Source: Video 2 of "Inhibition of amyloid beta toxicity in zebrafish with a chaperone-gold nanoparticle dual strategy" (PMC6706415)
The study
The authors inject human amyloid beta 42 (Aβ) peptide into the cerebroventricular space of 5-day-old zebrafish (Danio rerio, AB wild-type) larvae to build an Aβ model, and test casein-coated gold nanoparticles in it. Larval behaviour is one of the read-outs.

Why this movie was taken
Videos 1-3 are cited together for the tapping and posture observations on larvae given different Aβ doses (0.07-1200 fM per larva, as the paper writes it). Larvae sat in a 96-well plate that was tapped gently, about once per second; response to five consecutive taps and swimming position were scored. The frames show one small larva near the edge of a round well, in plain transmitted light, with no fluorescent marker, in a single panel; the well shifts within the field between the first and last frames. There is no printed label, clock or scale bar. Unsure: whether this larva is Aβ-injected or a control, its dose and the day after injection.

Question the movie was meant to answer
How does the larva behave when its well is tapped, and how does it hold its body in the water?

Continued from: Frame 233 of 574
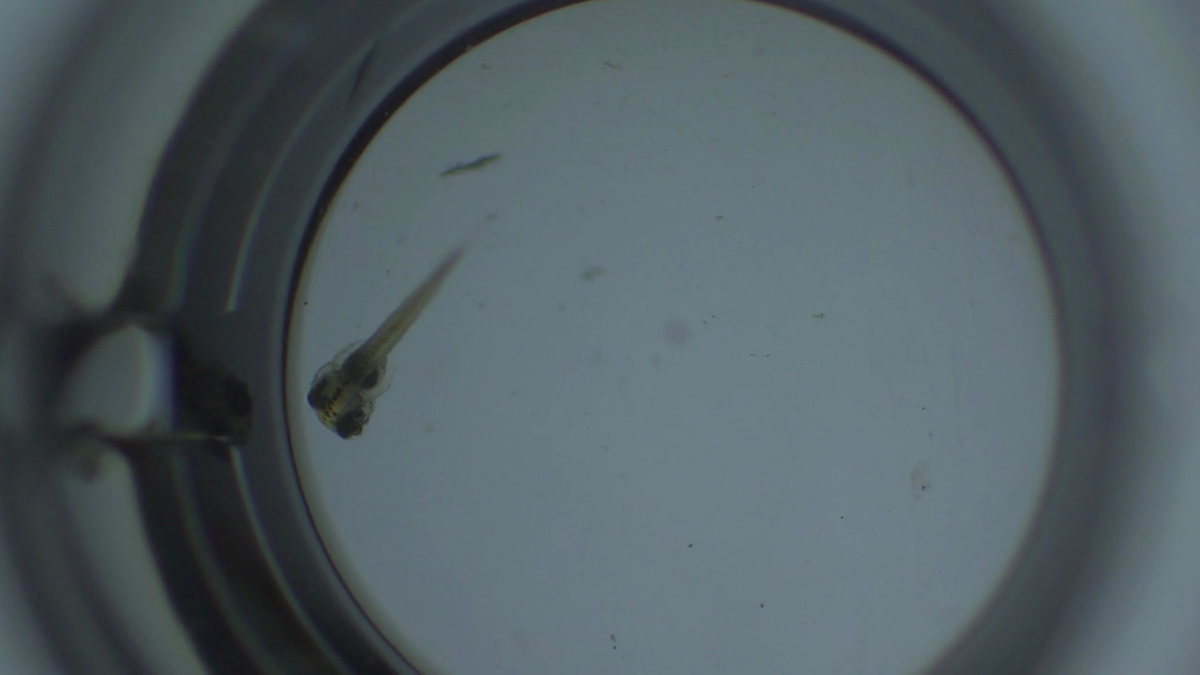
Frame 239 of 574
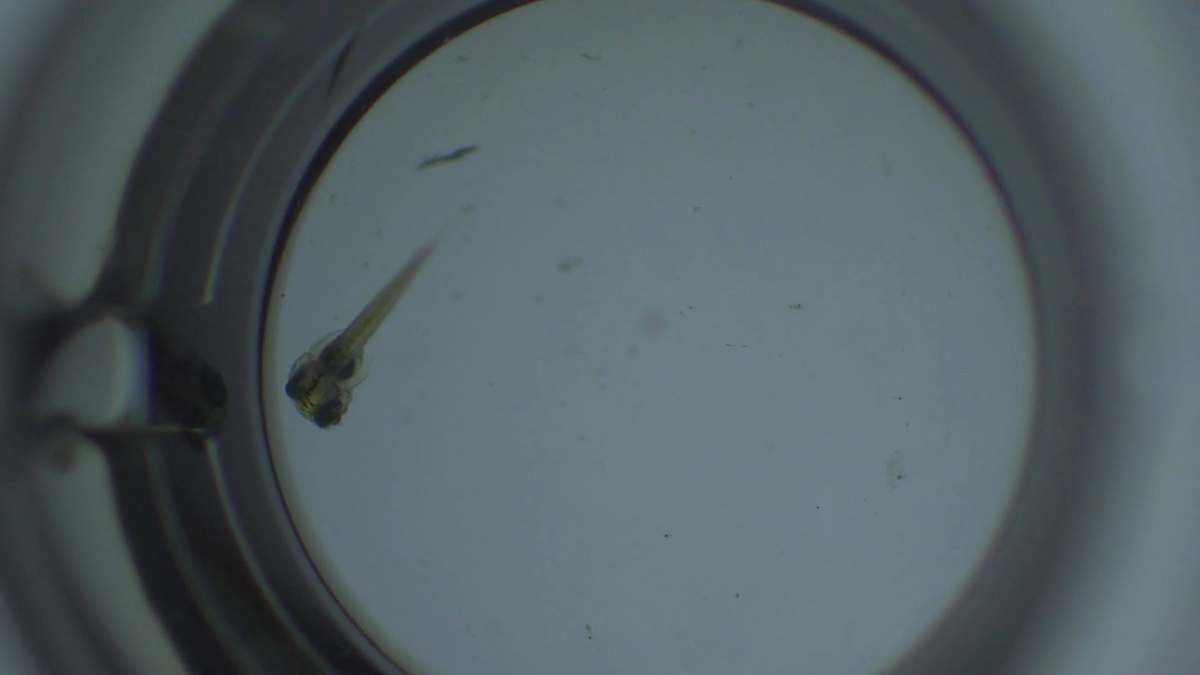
The larva gives no visible response as its well is displaced, and its resting posture is unchanged. The plate slides mostly over about three frames and then nearly settles, carrying the larva, fibre and specks together by almost the same distance. The larva therefore adds no swimming of its own: the trunk stays straight on the same heading, with no C-bend or tail stroke during the slide or in the few frames after it.

This displacement is more gradual than the jolt at frame 105. Hair cells of the inner ear respond to acceleration, so a slow slide may simply have fallen below the threshold of the startle circuit; habituation is also possible, and a late response could still follow. It is more likely a nudge than a clear tap, so this cannot be scored as a failed response or attributed to Aβ.

The tail is still blurred, the swim bladder still off the midline and the pectoral fins still spread, so the pitch and slight roll persist without a corrective bout.

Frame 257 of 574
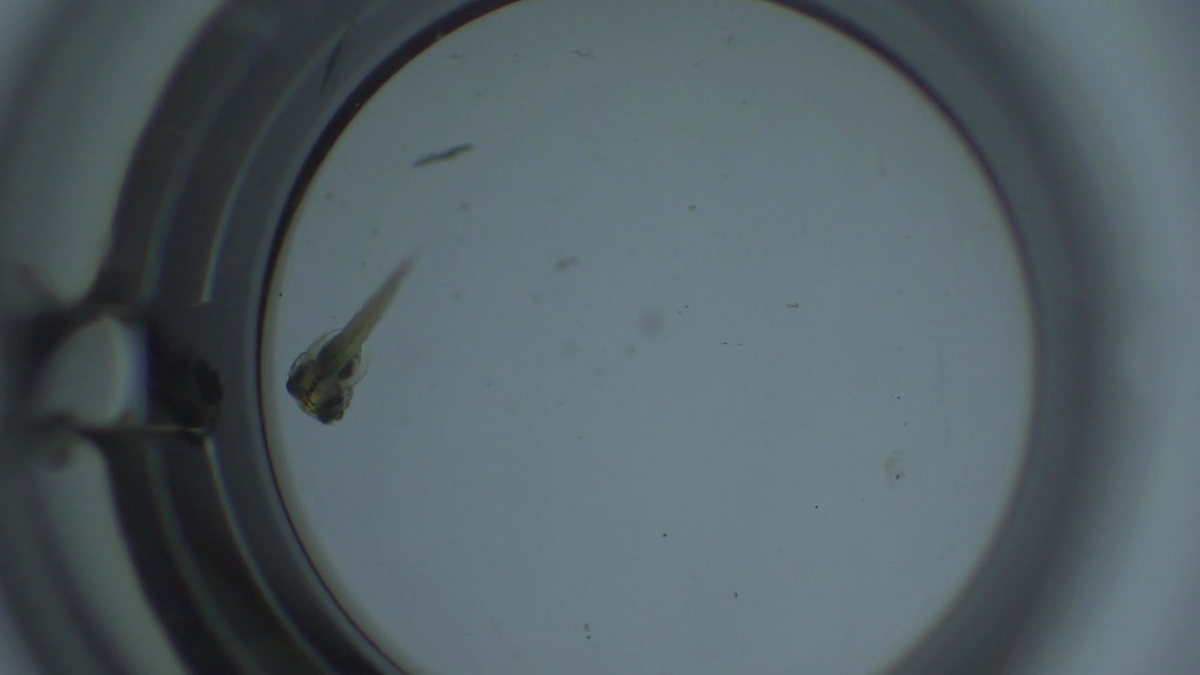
The larva keeps pitching steeper while it rests, with no corrective swim. Its tail tip draws in steadily toward the head, leaving the visible body about four-fifths of its length at frame 239, and the far tail fades further out of focus. The trunk stays straight, the heading holds and the snout hardly moves, so tilting explains the shortening better than bending or swimming. Passive torque remains the likely cause.

The body now looks nearly as foreshortened as just before the bout at frame 169. If vestibular sensing of tilt triggers those bouts, the utricle's drive to the hindbrain should be approaching threshold, and another bout would support that guess. Nose-up and nose-down still cannot be told apart.

No late bend followed the slide at frame 239, so that stimulus evoked no visible escape, though it was probably too gentle to test the circuit. The pectoral fins stay spread and the slight roll is unchanged.

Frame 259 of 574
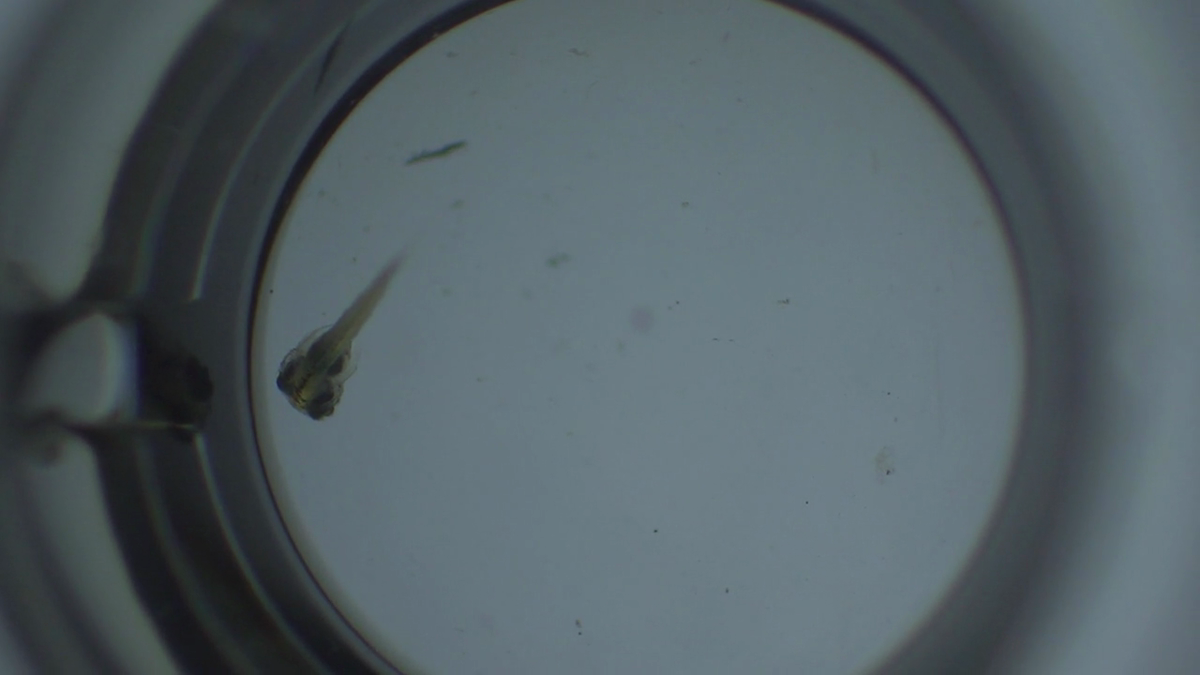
The larva does not visibly respond as its well is displaced again, and its tilted resting posture is unchanged. Most of the shift comes within one frame and then nearly stops, carrying the larva, fibre and specks almost equally. This start is more sudden than the slide at frame 239 and could be a light tap, but the image is not skewed as it was at frame 105. There the bend appeared in the same frame as the jolt; here the trunk is still straight one frame later, so a comparably fast escape is unlikely. The acceleration may have been too weak to drive inner-ear hair cells and the hindbrain to threshold, or the startle pathway may be habituated. A slower startle could still follow, so this is not yet a failed response and says nothing about Aβ.

The body remains foreshortened, with the tail tip blurred and the pectoral fins spread, so the corrective bout I expected has not begun.

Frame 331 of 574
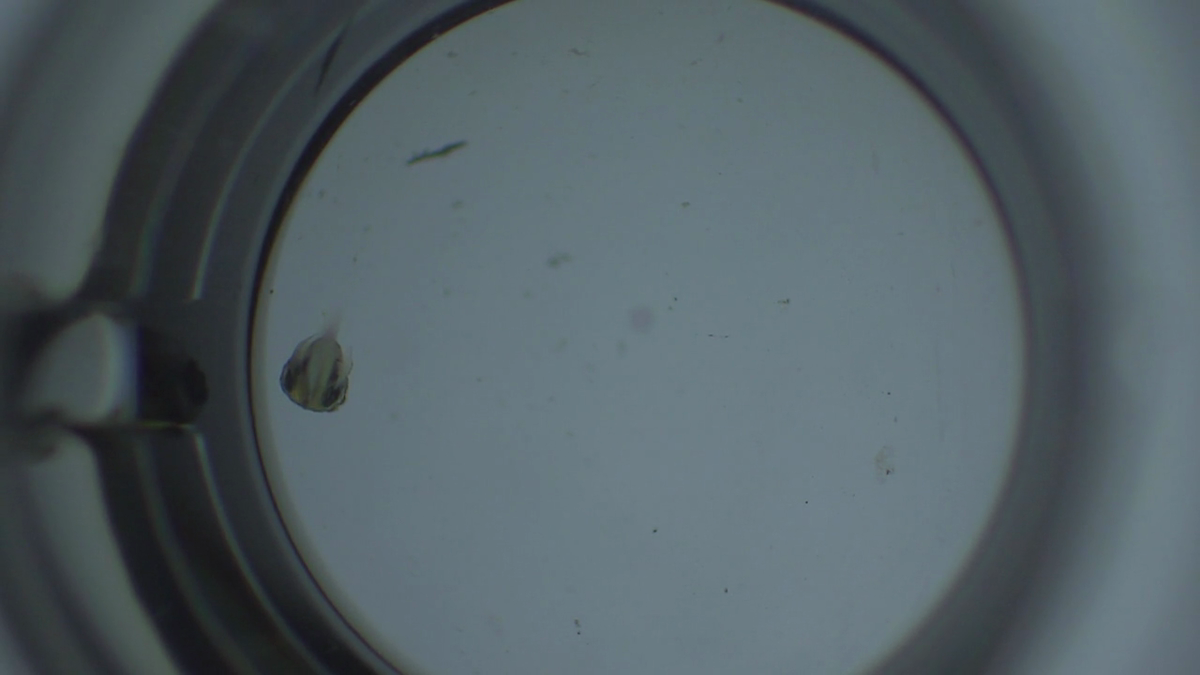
The larva keeps tipping as it rests until its body stands close to vertical, and no corrective swim appears. The visible body shrinks smoothly to about half its length at frame 259, the trunk draws in behind the head, and the tail fades to a faint blur while the head stays sharp. The snout hardly moves, so passive pitching still explains this best. The body axis also swings modestly toward the wall, probably a slow turn or roll.

The animal is now clearly steeper than before the bout at frame 169, which weakens my guess that a similar tilt would trigger correction. Its vestibular drive may be weaker, its threshold may vary, or it may be resting against the well floor or the water surface. The pale trunk seems to overlap the head, hinting at head-down if the camera is above, but this is not secure.

No escape followed the displacement at frame 259. Sustained tilt fits impaired postural control, but cannot by itself be attributed to Aβ.

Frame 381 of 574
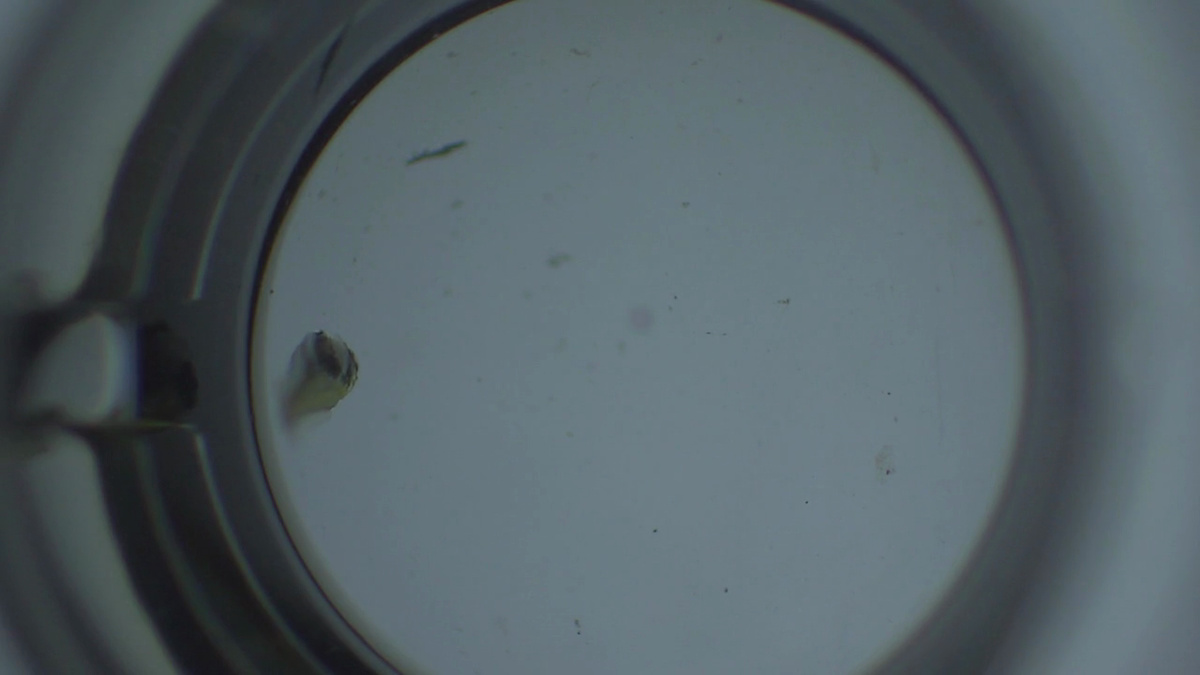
The larva tips through vertical and over to the other side, so it has lost upright posture further, with no swim bout to correct it. The pale trunk first lies over the head, making the outline nearly round; from about frame 364 the blurred tail emerges on the opposite side from before and lengthens. The head barely moves, and the well stays still, so no tap or visible escape contributes.

The blurred trunk covers sharp head detail, which strengthens the head-down reading if the camera is above. Front-heavy torque alone should have stopped near vertical, because viscous drag leaves a larva little momentum, so my earlier passive explanation now looks incomplete. The head is probably resting on the well floor as a pivot while the body topples; unseen fin strokes, a twist about the long axis or slow flow could contribute.

A simple pitch past vertical would leave the larva belly-up, but twisting could prevent that, and the body surface facing us is unclear. Vestibular righting has visibly failed so far, whether from weak drive, muscle fatigue or inactivity; Aβ cannot be singled out.

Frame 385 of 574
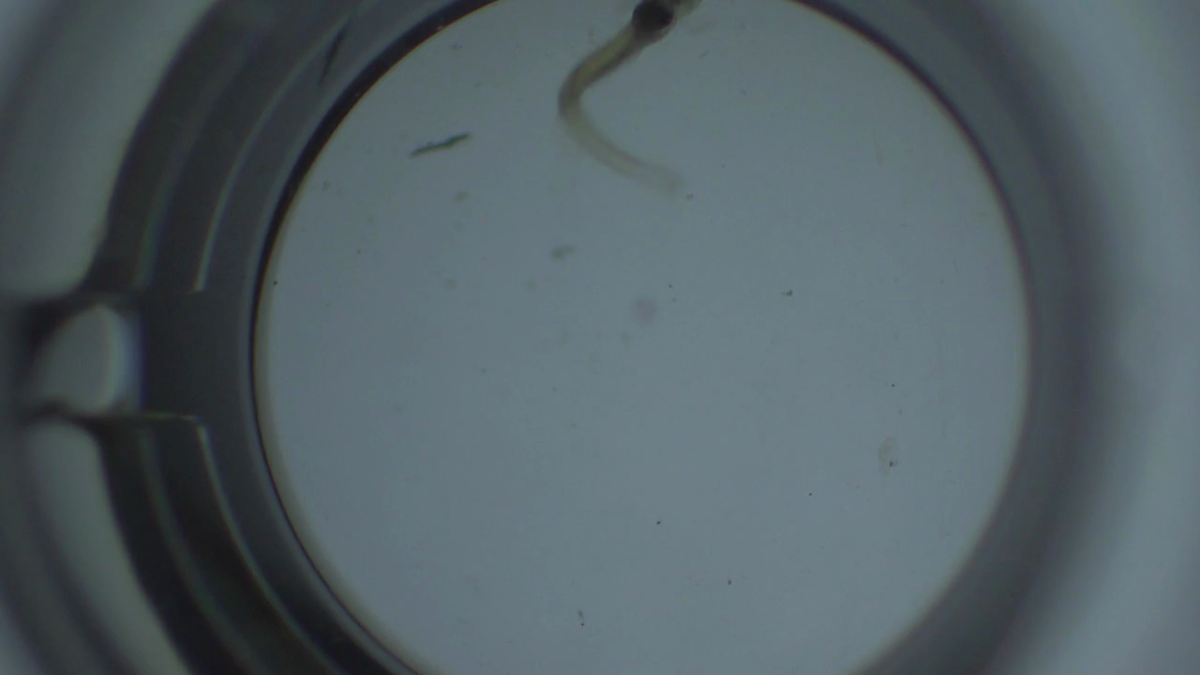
The larva answers a probable tap with a vigorous escape, so its sensory, hindbrain and spinal motor pathways still work after the long topple. The fibre blurs and the well starts to shift at frame 382 while the animal is still upended; one frame later its body is stretched out and its head smears forward. Inner-ear hair cells probably triggered this through Mauthner or related hindbrain neurons, though any initial C-bend falls between frames.

Swimming follows: by frame 384 the larva has crossed to another part of the rim, and the tail has reversed its curve, then bends much more sharply to that same side by frame 385. Alternating contraction of the two flanks explains this better than water movement. Such force makes muscle fatigue, which I raised at frame 381, unlikely.

The near-vertical posture is gone, but the probable swim bladder beside a bulging belly at frame 383 suggests a partial roll. The head has now left view, so upright balance cannot be judged.

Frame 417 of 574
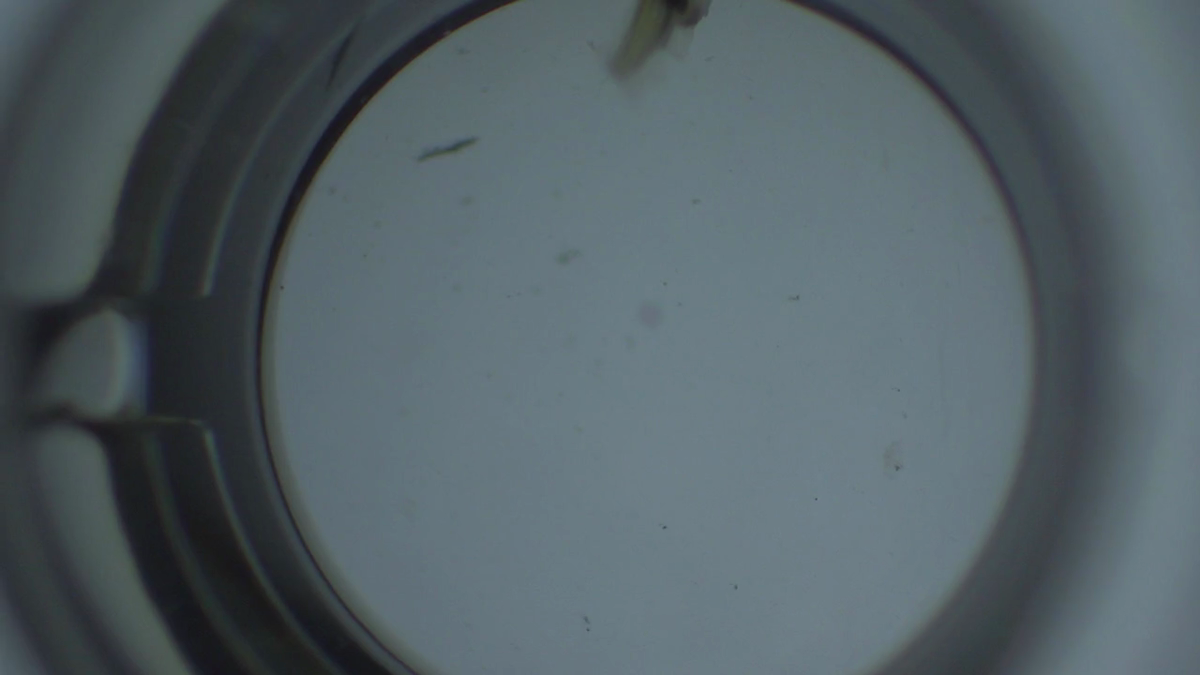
The larva ends its escape within a few frames and is soon tilted again, so the bout moved it but restored level posture only briefly, if at all. By frame 387 the strong tail bend is gone, and over the next few frames the stretch from the dark area probably at the swim bladder to the blurred tail keeps shortening. The trunk lies nearly straight. Steep pitch explains this best, though the head is out of view and a hidden curl cannot be excluded.

The tail then drifts slowly to one side until frame 401, when a second, weaker bout begins. At frames 402-403 the tail abruptly reaches out with a gentle bend. By frame 404 it has drawn back and swung the other way, and it settles by frame 406. The well is still throughout, so spinal circuits probably contracted trunk muscle spontaneously or in response to tilt. Passive drift would not reverse within a frame or two. The body is as foreshortened afterwards as before, so this bout failed to level it.

A small shift of the well just before this frame carries the larva along without a visible bend, but it looks too gentle to count as a missed tap. Repeated tilting alongside vigorous escape suggests that balance is weaker than motor output, whatever its cause.

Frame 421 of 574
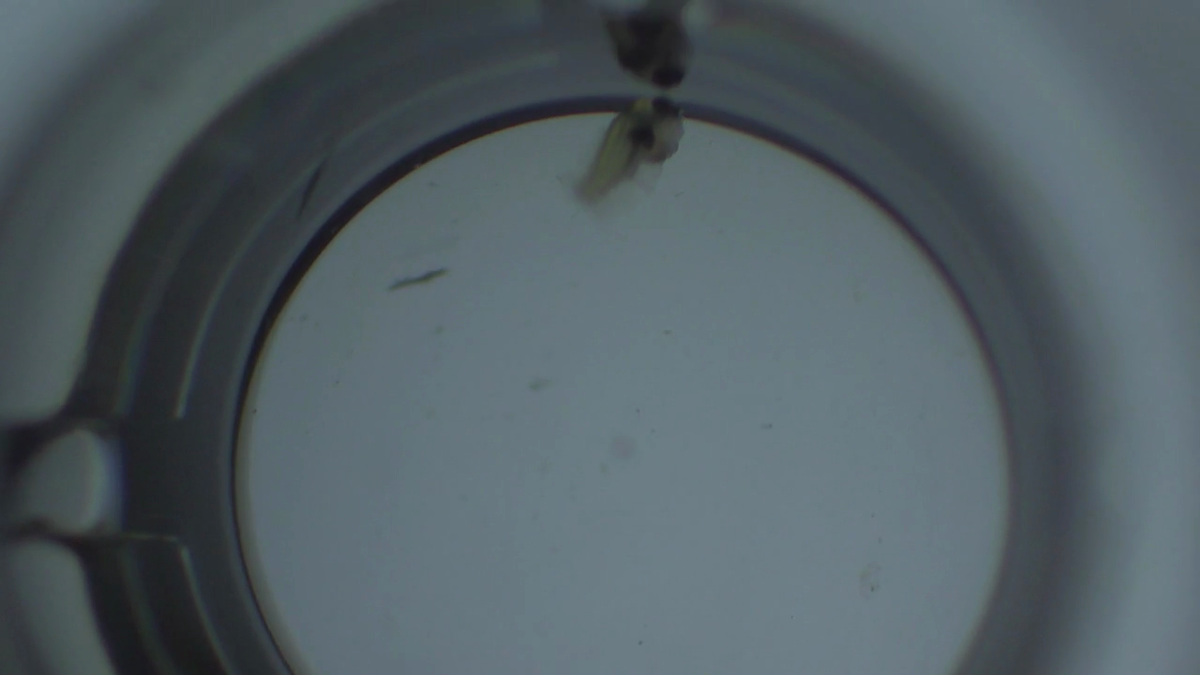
The larva makes no visible movement of its own while its well slides through the field, and it is still tilted. Over these four frames the fibre and the animal travel almost equally, and the trunk stays straight with no C-bend or tail stroke. The slide starts within one frame but then runs on steadily in one direction, at well under half the speed of the jolt at frame 105, so it is probably the plate being recentred. Its onset may still have excited the inner-ear hair cells, but more weakly than that jolt, so this is not a clear missed tap response.

The slide brings the head back into view, against the wall; the dark shape beyond the rim is most likely its mirrored or refracted image, not a second larva. No curl was hidden there, so the short body with its blurred tail does reflect steep pitch, as I suspected at frame 417. The rounded belly bulges to one side of the pale trunk, beside a dark spot that is probably the swim bladder, suggesting that the larva is rolled well onto its side too. Vestibular righting therefore remains incomplete after the escape, though contact with the wall may help hold this posture.

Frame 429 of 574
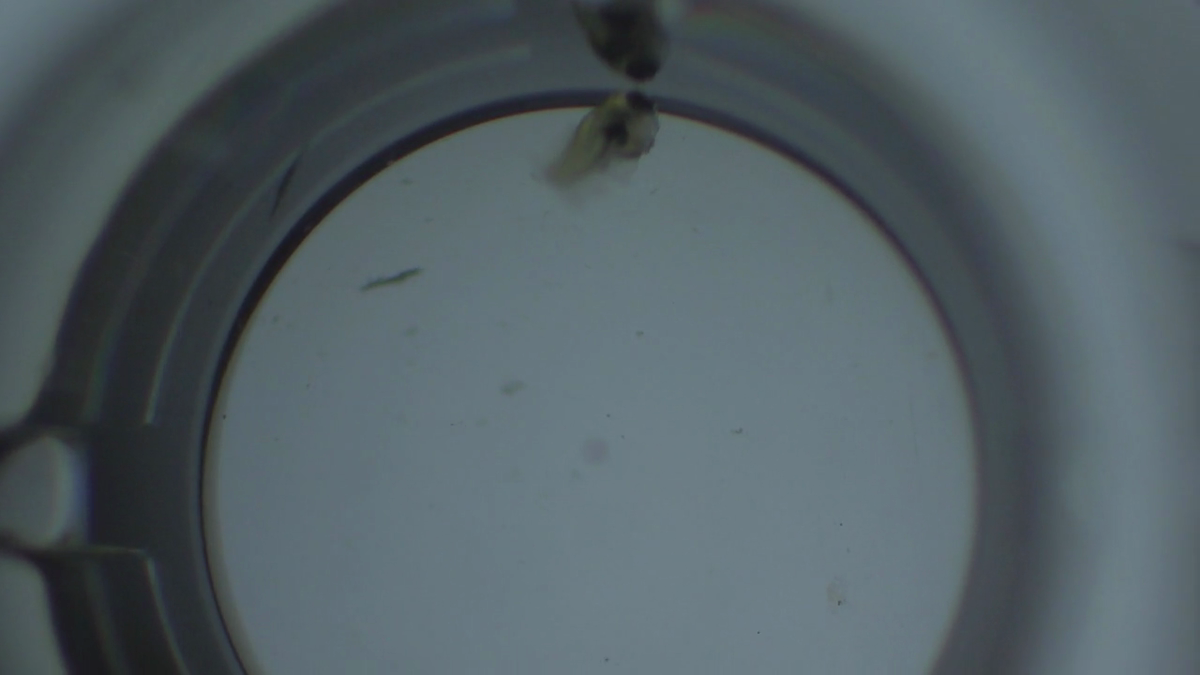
The larva still makes no visible swimming movement and stays tilted against the wall. The well nearly pauses and then slides again just before this frame, carrying the animal and the fibre together by almost the same distance. The trunk stays short and nearly straight, with no C-bend or tail stroke, so no escape command has visibly reached the flank muscles. This second shift could be a light tap or more handling of the plate, and a late bend could still follow, so it is not yet a missed response.

The tail is a little blurrier and sits slightly closer to the wall, hinting at slow further tipping or a small roll, though motion of the plate during readout could contribute. No vestibular correction is visible since the slide at frame 421. Contact with the wall may be propping the larva, so this quiet tilt alone cannot show that its balance circuits have failed.

